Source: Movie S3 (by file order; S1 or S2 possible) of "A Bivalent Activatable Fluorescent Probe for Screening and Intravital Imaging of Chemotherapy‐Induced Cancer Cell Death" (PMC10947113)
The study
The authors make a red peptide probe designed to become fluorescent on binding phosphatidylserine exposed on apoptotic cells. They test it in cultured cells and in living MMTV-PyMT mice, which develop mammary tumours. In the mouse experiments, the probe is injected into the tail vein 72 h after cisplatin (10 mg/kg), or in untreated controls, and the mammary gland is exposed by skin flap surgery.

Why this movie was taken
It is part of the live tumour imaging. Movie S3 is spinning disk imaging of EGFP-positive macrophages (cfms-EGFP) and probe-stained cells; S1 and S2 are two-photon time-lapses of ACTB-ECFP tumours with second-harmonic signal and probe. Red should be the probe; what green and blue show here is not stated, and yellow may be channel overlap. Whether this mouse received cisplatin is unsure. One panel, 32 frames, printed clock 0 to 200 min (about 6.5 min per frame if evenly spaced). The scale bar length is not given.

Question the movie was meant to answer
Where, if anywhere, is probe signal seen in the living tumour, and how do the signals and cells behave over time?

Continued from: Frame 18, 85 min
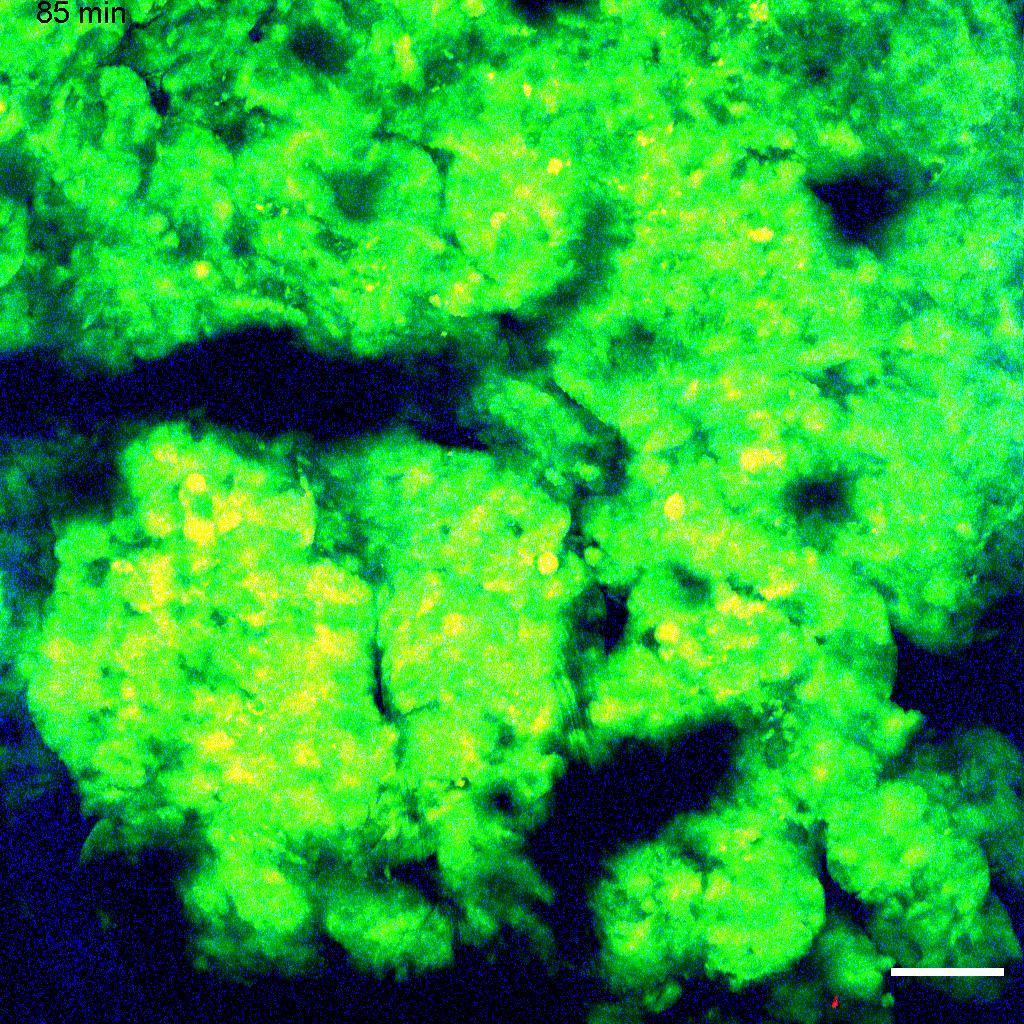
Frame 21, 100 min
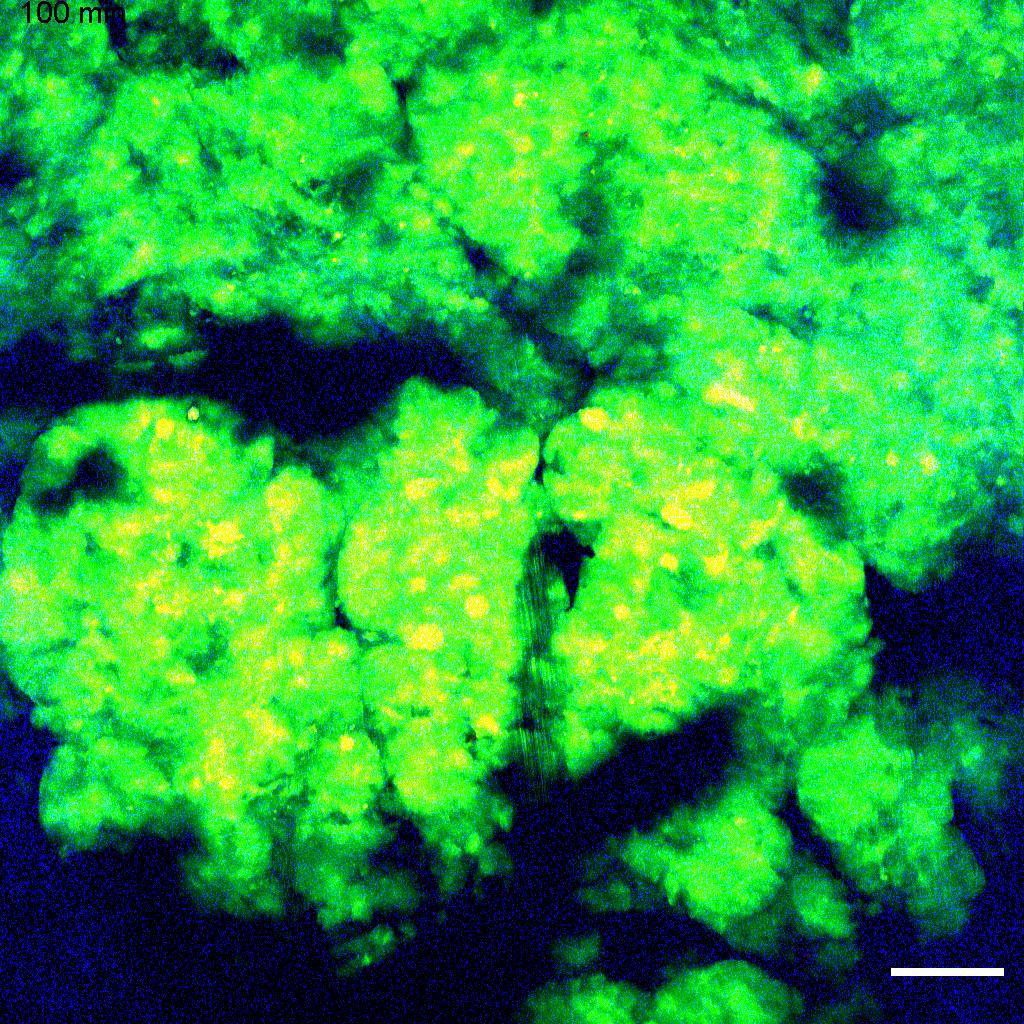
The tumour holds almost the same section through 95 min, then a new plane comes into view in one step by 100 min. The cleft between the middle and right lower lobules is now a long band of fine parallel strands. These carry the ECFP-channel signal but no second harmonic, although collagen bundles are visible elsewhere in the same section, so elongated stromal cells or elastic fibres are at least as likely as bundled collagen. The sharp-edged dark pocket beside the band lies between it and the epithelium, as a stromal gap or vessel would. The dark area that lay beside the left lobule at 75 to 95 min now falls within its outline. It has hardly moved while the lobule changed around it, so it is not a newly formed cavity.

From 85 to 95 min, the left lobule's angular patches and a round overlap body in the right lobule persist, with no clear fragmentation or uptake. At 100 min the middle and right lobules show more cell-sized overlap bodies; because they arrive with the new plane, they do not show a wave of death. The probe-only spot stays beside the lowermost cells through 95 min, then disappears with that section, so its loss is not evidence of clearance.

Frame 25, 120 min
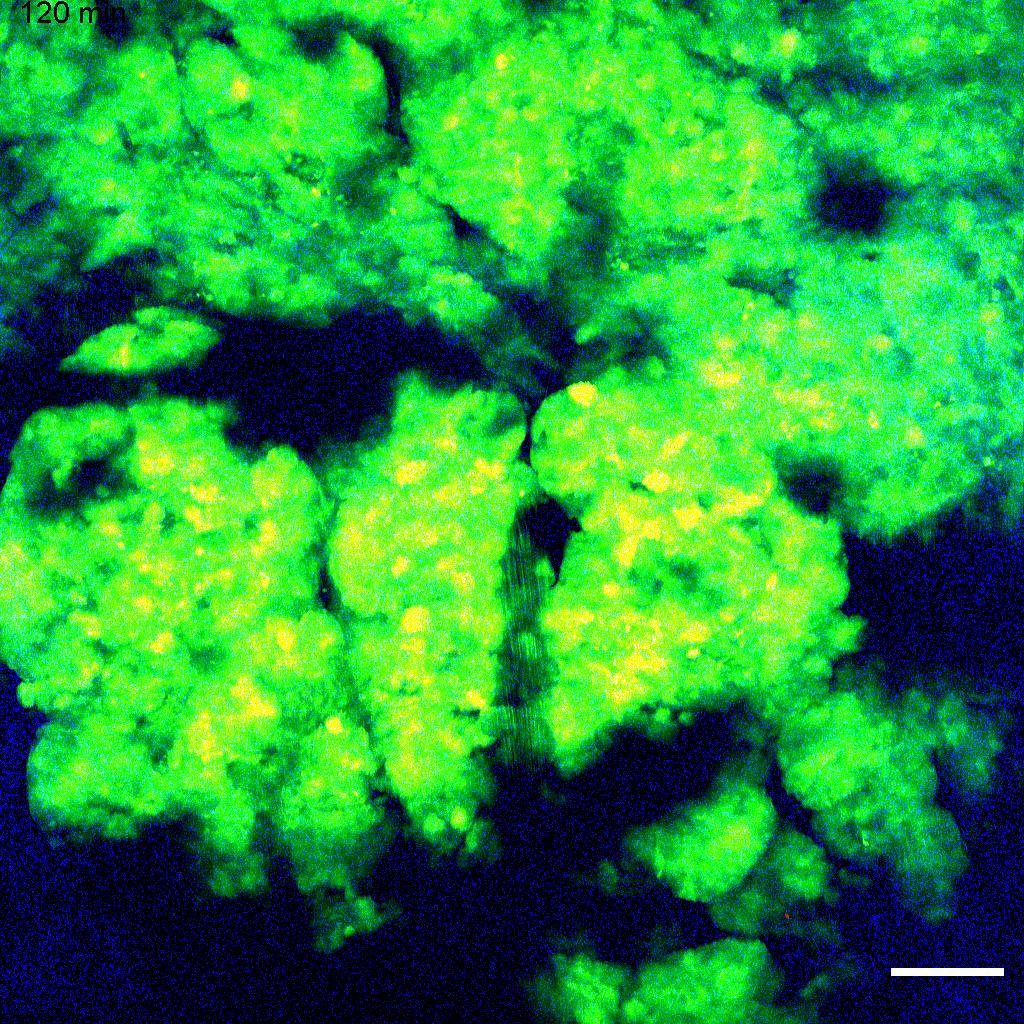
The tumour now drifts through the section gradually, so its cells can be followed for 20 min. In the large upper cavity, a few thin cell streaks become a solid, lens-shaped island by 120 min. Proliferation could not build this so quickly; the tip of a lobule or a cell cluster is probably entering the plane. It also shows that this cavity is a real space that cells can occupy at another depth. The cleft between the left and middle lobules, already open at 100 min, persists as a boundary between them. A small soft-edged dark centre shows in the right lobule; the drift is too small here to tell a lumen from a shadow.

Probe overlap stays level, with no accumulation over these 20 min. Several overlap bodies, including the one at the right lobule's upper edge and a large one in the middle lobule, keep their places without visible blebbing, fragmentation or uptake. They may be late-stage or uncleared dying cells, but bright living cells remain possible.

Probe-only spots are present beside the small lower lobules from 105 min, then become fainter but persist to 120 min. They may include the earlier spot returning to view; debris or probe aggregates fit better than intact cells.

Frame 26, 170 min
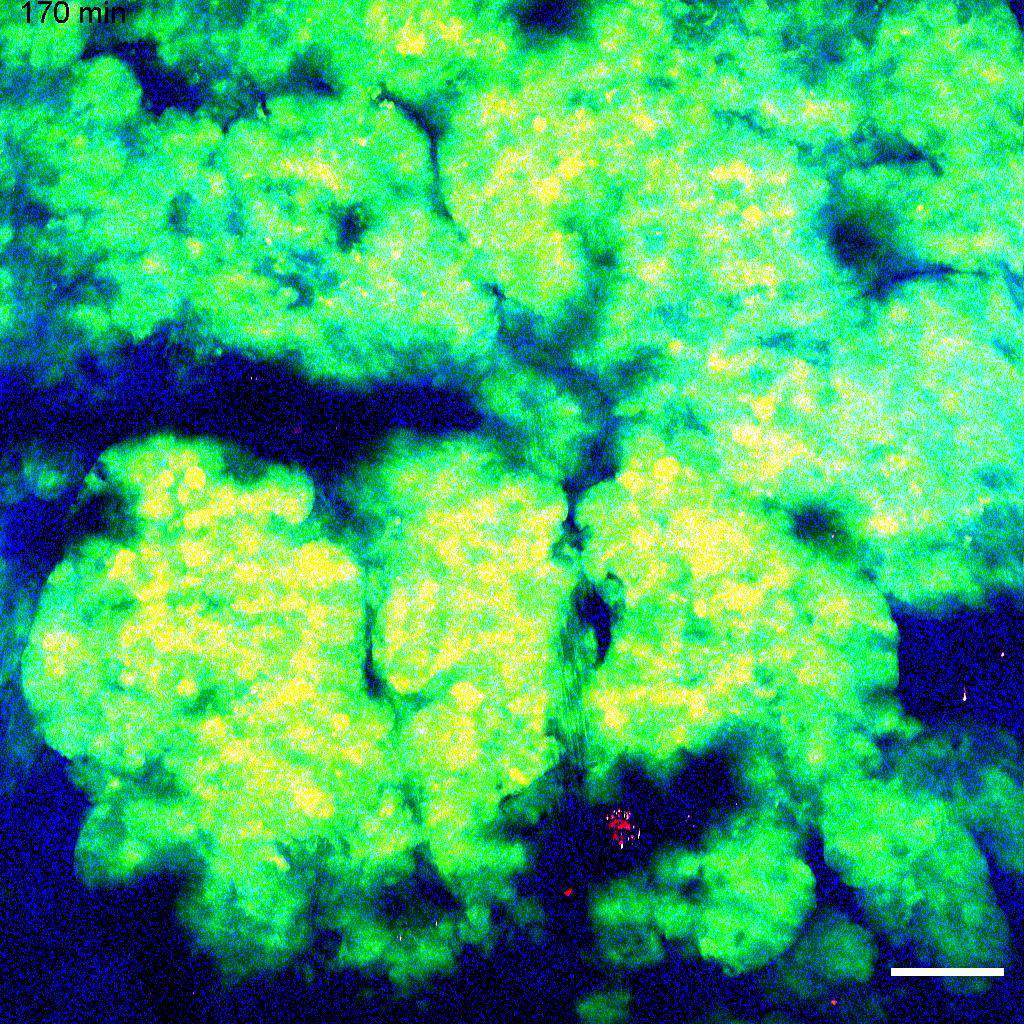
The tumour keeps its lobular architecture across these 50 unrecorded minutes, but its cells have again moved into a different section. The lobules shift together, the lens-shaped island is gone, and collagen bundles return across the upper tumour and far side, as at 0 min, so the plane probably lies near the collagen layer again. Small dark pockets show in an upper lobule, possibly lumens, vessels or shadows. The parallel-stranded band and its adjacent pocket persist, supporting a stromal septum there.

Probe overlap is now broader and about half as strong again on average, including upper lobules that showed little before. The second-harmonic channel nearly doubles over the tissue, and both channels also rise in cell-free spaces. Such a general gain fits depth or detection better than synchronous apoptosis; probe accumulation during the gap is possible. A group of rounded, cell-sized overlap bodies at the left lobule's top could be dying cells or bright living ones.

The clearest probe-dominant object yet lies in the space below the right lobule: a probe-only core, roughly cell-sized, ringed by bright puncta that carry all three signals. The puncta therefore suggest autofluorescent or pigmented material as much as probe. The object could be a fragmenting apoptotic cell, a phagocyte holding debris, or an aggregate. Its formation was not seen, so it may simply have drifted in.

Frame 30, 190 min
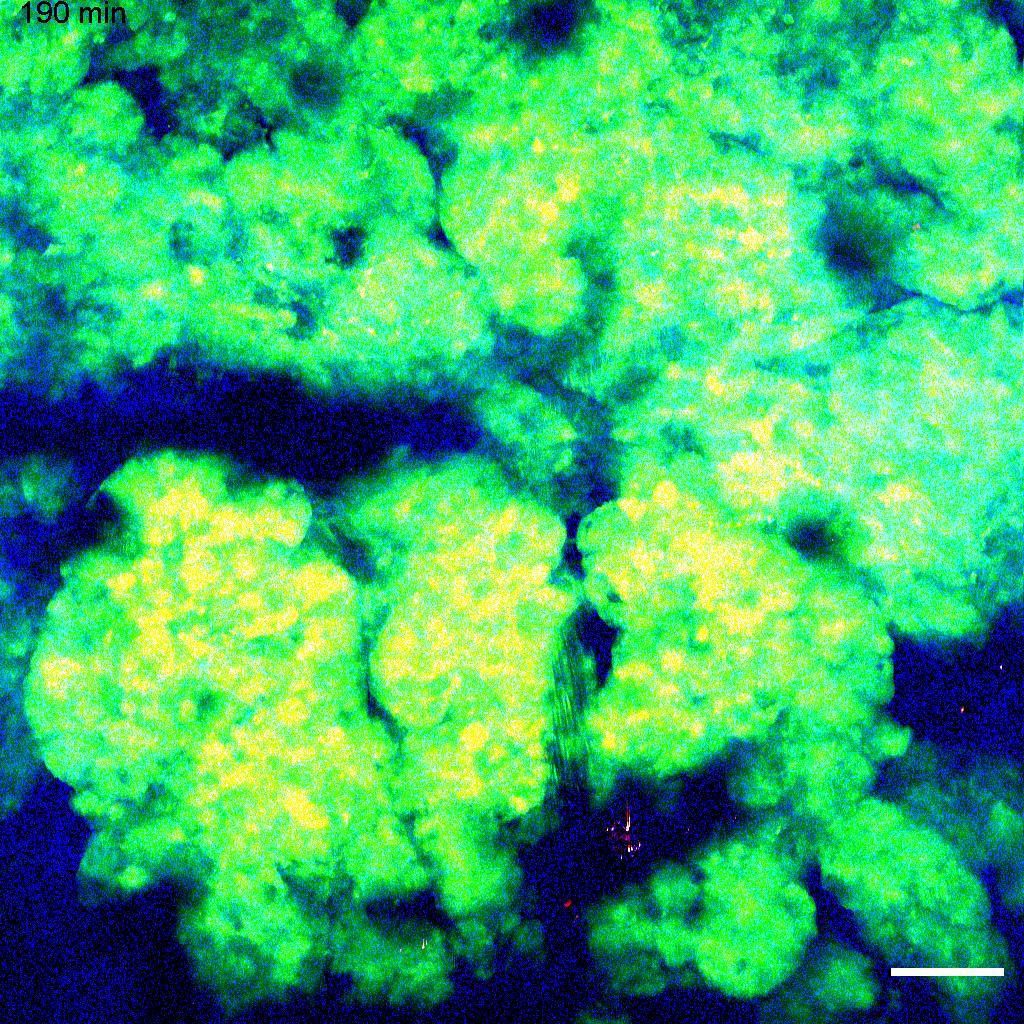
The tumour now moves only slowly through the section, and its lobules keep their neighbours for 20 min. The dark pocket in the upper left lobule moves only about half as far as the surrounding cells, so a lumen, a vessel and a shadow all remain possible. The parallel strands between the middle and right lobules spread into a wider band, strengthening the case for a stromal septum.

The overlap bodies atop the left lobule are separate until 175 min, then merge into one bright patch by 180 min. No shrinkage, blebbing or uptake is seen, so overlapping cells at a new depth are likelier than a change in the cells themselves. Overlap remains strongest in the lower lobules and does not increase overall, so no probe accumulation is seen here.

The probe-dominant object in the space below the right lobule stays almost in place, making an actively crawling phagocyte less likely. Its core loses signal at every step, by about 85% from 170 to 190 min, while its ring of multi-signal puncta keeps its number and brightness. A tiny probe-only spot nearby persists, dimming less. The core's steady loss could be bleaching, slow departure from the plane or breakdown of an apoptotic remnant, but no fragments are seen separating.

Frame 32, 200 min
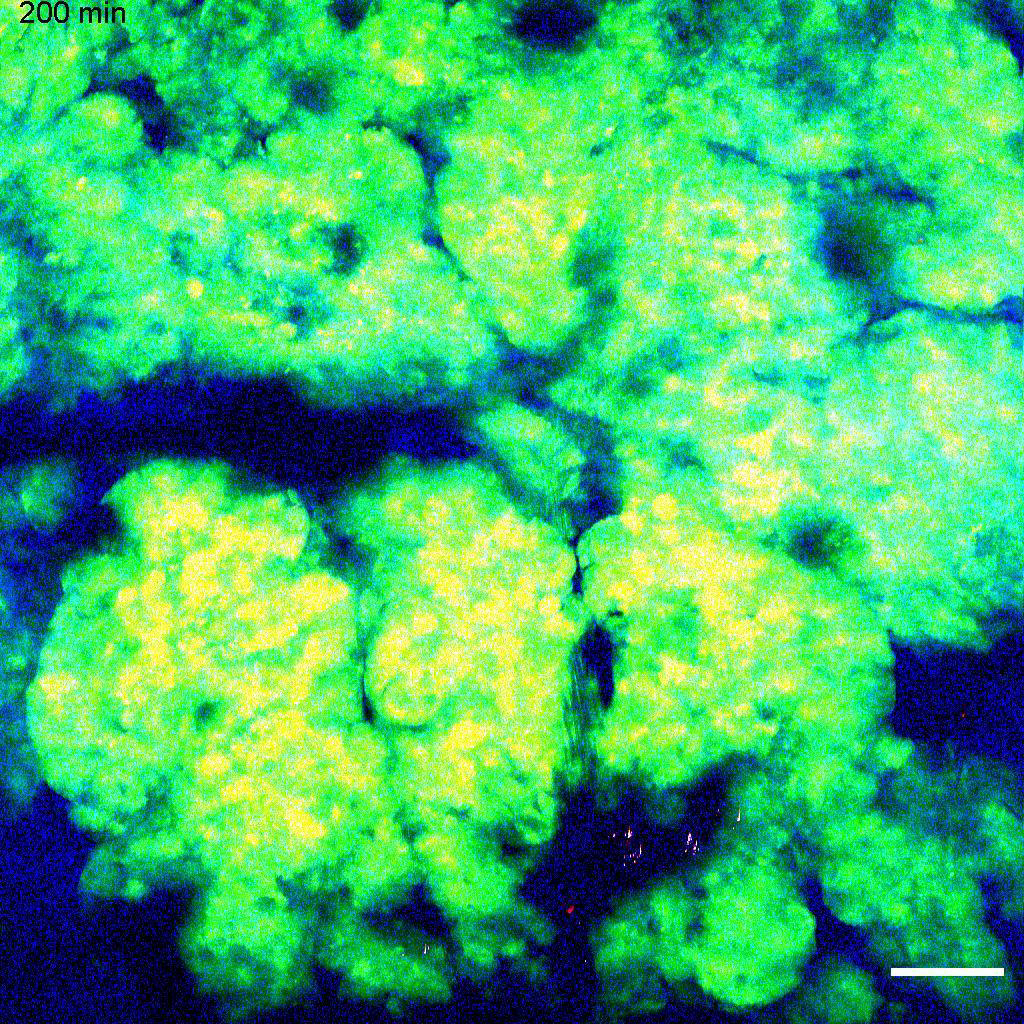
The tumour ends with its lobular architecture intact, its lobules still drifting together through the section. The cleft above the pocket between the middle and right lobules closes to a slit by 200 min, while the pocket itself stays open beside a somewhat narrower stranded band. Overlap rises by about 6% in the last 5 min, after a slight fall at 195 min. Such a small, tissue-wide change fits depth or detection better than a burst of apoptosis.

In the space below the right lobule, a second cluster of puncta appears faintly at 195 min and clearly by 200 min, with another spot at the neighbouring tissue edge. The first cluster stays put, and nothing is seen travelling between them, so spreading fragments are not shown. The first object's probe-only core has now almost vanished, leaving puncta that carry all three signals, so autofluorescent or pigmented debris, photodamage or aggregates become likelier than an apoptotic cell. The tiny probe-only spot nearby keeps its signal, so the core's loss is not a general loss of probe detection.

Over 200 min, probe overlap is regional and mostly epithelial, but no cell is seen dying or being engulfed.

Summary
MMTV-PyMT drives mammary epithelium to pile up into lobules, here separated by narrow stromal septa and wider spaces. Ubiquitous ACTB-ECFP fills the tissue, and collagen shows separately by second harmonic. The probe should mark cells whose apoptotic scramblases have exposed phosphatidylserine.

At 0 min the tumour is densely packed under collagen bundles, and probe overlap is strongest in the lower lobules. By 30 to 45 min the collagen has left the section, overlap has fallen to about a third, a space has opened between lobules and loose cells lie in it. Overlap and some collagen return at 50 to 55 min. From 75 min the lower lobules are separate masses, and by 100 to 120 min parallel strands mark a septum between two of them. Collagen bundles are back at 170 min, after 50 unrecorded minutes, with overlap about half as strong again; it then stays roughly level to 200 min.

Whole lobules shift together, and collagen and overlap fall and return together at the main changes, so most changes probably reflect tissue drift and imaging depth. Overlap does not rise from 100 to 120 or from 170 to 200 min. Its late gain falls entirely in the unrecorded gap, when signal in cell-free space rises too, so better detection is at least as likely as probe accumulation.

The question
The movie answers this partly. Apparent probe signal lies mainly as overlap within the tumour lobules, as cell-sized bodies and irregular patches, strongest in the lower lobules (0, 75, 120 and 200 min). Signal with little overlap is limited to tiny spots (80 to 95, 105 to 120 and 170 to 200 min) and the core of one object at 170 min, which had almost vanished by 200 min. Several bodies stay with their neighbours for 10 to 20 min, notably from 55 to 65 and 100 to 120 min. No blebbing, fragmentation or engulfment is visible.

The movie cannot show that these cells are apoptotic. Probe signal closely follows ECFP brightness and becomes strong only where ECFP nears the top of its display range, so bleed-through could explain much of it; treatment is unknown. Lower lobules still carry roughly 1.5 to 2 times the probe signal of upper ones at similar, clipped ECFP, so some real regional staining is possible. In another two-photon movie of the study, ECFP-bright cells lack diffuse probe signal and probe marks a few compact bodies; in the spinning disk movie, a regional probe patch does not follow the widespread tumour signal. Display settings may differ. Macrophages are not labelled here, and drift prevents reliable measurement of probe gain.

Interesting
1. Lobules differ in overlap. Even at 75 and 120 min, the lower lobules carry more than most upper ones. This could reflect local death, vessel access or clonal differences, but also brighter ECFP and depth. I am fairly sure of the pattern and unsure of the cause. Unsaturated imaging with single-colour controls, and cleaved caspase-3 and perfused-vessel staining of the same lobules, would test it.

2. A septum of fine parallel strands runs between two lobules beside a sharp-edged dark pocket (75, 120, 200 min). The strands carry the ECFP-channel signal without visible second harmonic, even where collagen shows elsewhere in the section. They may be elongated stromal cells, a nerve or elastic fibres; collagen lying unfavourably for detection is not excluded. I am fairly sure the band is real, less sure of its composition. Vimentin, nerve and elastin staining and a vascular dextran would identify band and pocket.

3. Several soft-edged dark spots, including lumen-like centres, stay nearly in place while cells slide two or more cell widths past them (65 to 95 min). A lumen should travel with its epithelium, so shadows from absorbing structures above, or vessels crossing the plane, are likelier. I am fairly sure they do not follow the lobules, and unsure what they are. A vascular dextran and a depth stack would decide.

